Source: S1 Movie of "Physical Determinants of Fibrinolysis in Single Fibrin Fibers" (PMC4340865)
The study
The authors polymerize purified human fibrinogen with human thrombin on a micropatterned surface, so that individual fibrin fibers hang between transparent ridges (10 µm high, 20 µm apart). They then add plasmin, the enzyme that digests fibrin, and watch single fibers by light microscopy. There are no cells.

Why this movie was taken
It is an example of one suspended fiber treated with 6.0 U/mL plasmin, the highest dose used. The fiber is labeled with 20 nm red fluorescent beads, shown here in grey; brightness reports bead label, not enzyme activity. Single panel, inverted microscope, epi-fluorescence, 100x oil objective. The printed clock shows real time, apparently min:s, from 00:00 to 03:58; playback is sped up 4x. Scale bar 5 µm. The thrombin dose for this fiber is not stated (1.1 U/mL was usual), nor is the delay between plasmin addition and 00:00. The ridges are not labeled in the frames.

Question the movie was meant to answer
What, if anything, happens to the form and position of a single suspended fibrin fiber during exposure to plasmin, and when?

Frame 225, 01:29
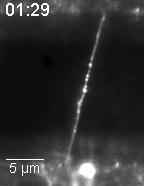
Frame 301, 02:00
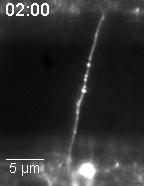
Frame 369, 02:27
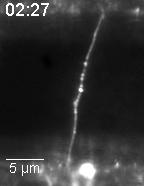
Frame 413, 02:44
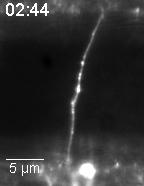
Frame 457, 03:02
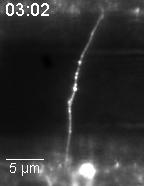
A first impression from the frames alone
The fiber lengthens along much of its span and goes slack without being severed at the highest plasmin dose. Frames: bead clusters keep their order but move apart, by about 5-6% from 01:15 to 03:40. The gain is shared by several intervals, and the stretch toward the upper ridge lengthens similarly. A lasting bow deepens from about 02:00, and no gap appears by 03:58. Knowledge: plasmin cuts molecules one at a time within a bundle of parallel protofibrils, and fibrin fibers are reported to form under tension. Inference: scattered cuts let surviving protofibrils stretch or slide, so loss of tension comes well before any transverse cut. Mechanically, such a fiber could stop carrying load while still looking intact. There is no untreated control, and heavy bead labeling may protect against cutting.

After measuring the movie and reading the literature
Clot fiber lengthens and slackens without being cut
A single blood-clot fiber exposed to the clot-dissolving enzyme plasmin grew longer and went slack instead of being cut in two, which is the headline result the source paper already reports and pictures for this same fiber.

Fibrin fibers polymerize under tension. When plasmin digests one, it may be cut across, or it may loosen along its length. The first reader saw the second fate here, and the pixels agree. What the movies cannot show comes first: there is no untreated fiber, no force and no depth, so plasmin as cause and loss of load are inferred.

From 01:15 to 03:40 the inner bead path grows from 12.90 to 13.63 µm, or 5.6%, and 4 of 4 inner intervals gain, by 4.5 to 7.1%. The bow grows from about 0.2 to 1.5 µm. Ridge marks move no more than 0.25 px. No gap appears in any of 597 frames, by a test that does find a 0.8 µm artificial gap. Against a clean 5-6%: the projected ridge-to-ridge gain is only about 2.9%, since the lowest stretch shortens by about 4%; focus drift alone moved the apparent length by about 2% before the refocus; the fiber widens out of focus late.

In 3 of 3 movies the fiber starts straight and bows uncut, but the authors picked these as examples of elongation, so they give no frequency.

The best explanation is partial lysis that raises rest length above the ridge spacing, with tension lost before any cut. The reader's sliding or stretching protofibrils are untested; the authors instead propose loss of αC cross-links or of a stretched outer shell.

It is not new. The movie's caption calls it an elongating fiber; Figure 2E-F is this same fiber before and after; the abstract says 29% of fibers elongate; the text describes loss of tautness and prestrain; Figure 3B includes this dose. Later work (PMC10081780) shows that bead dose alters cutting and elongation, supporting the reader's caution.

One detail I did not find in the paper: from 01:24 to 02:00, label in this fiber moves outward toward both ridges while ridge-to-ridge length is unchanged. The method recovers a synthetic stretch and focus is steady then. But it is 1 of 3: S2 lacks the outward movement at its lower end, and S3 shows it clearly only once bowed, at poor correlation. Early mid-span softening is one reading; tilt or anchor change are others. I put it at about 18%, and overall interest is low.

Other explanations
1) Stage drift, ridge movement or anchor slip, about 2%. Against: ridge marks move no more than 0.25 px and the bead spacings themselves grow.
2) Focus or tilt as the whole cause, about 3%. For: refocus, the ~2% spurious change, late widening. Against: 5.6% exceeds it, the bow is plain, and width is flat from 01:24 to 02:00.
3) Light or bead load alone without plasmin, about 5%. Against: the paper's statement. Not tested here. Bead load as a modifier of cut versus elongate is well supported elsewhere (PMC10081780).
4) Flow bending a fiber of unchanged length, about 2%. Against: a bow between fixed ridges needs more length. Flow may set direction.
5) Sliding, αC-network swelling or shell loss: cannot be told apart.

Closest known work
Nearest: PMC4340865 (source, opened): same fiber, same effect, same loss-of-prestrain explanation. Left as new: only the local bead-spacing time course.
PMC10081780 (opened by keyword passages): 20 nm bead-labeled fibers with plasmin are cleaved or 'elongate', losing tension; bead dose alters both. Differs in testing label dose; addresses the card's bead-protection caveat.
PMC5467299 (opened by keyword passages): review restating tension loss and elongation during lysis, citing the source.
PMC11703044 (abstract, and opened by keyword): single-fiber lysis model; my keywords hit only its reference list, so I do not count it as a report of this effect.

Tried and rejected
Drift as cause: ridge patches static. Duplicated frames: none. Pre-00:59 lengths as baseline: rejected for focus drift and refocus. Beads b77 and late b110: peaks merge or jump, dropped. Hidden gap: looked for in all 597 frames with a positive control, none. Defocus as the source of the 01:24-02:00 outward movement: width flat. Outward movement before slack as a general feature: not repeated in S2 or S3, so narrowed to 1 of 3.

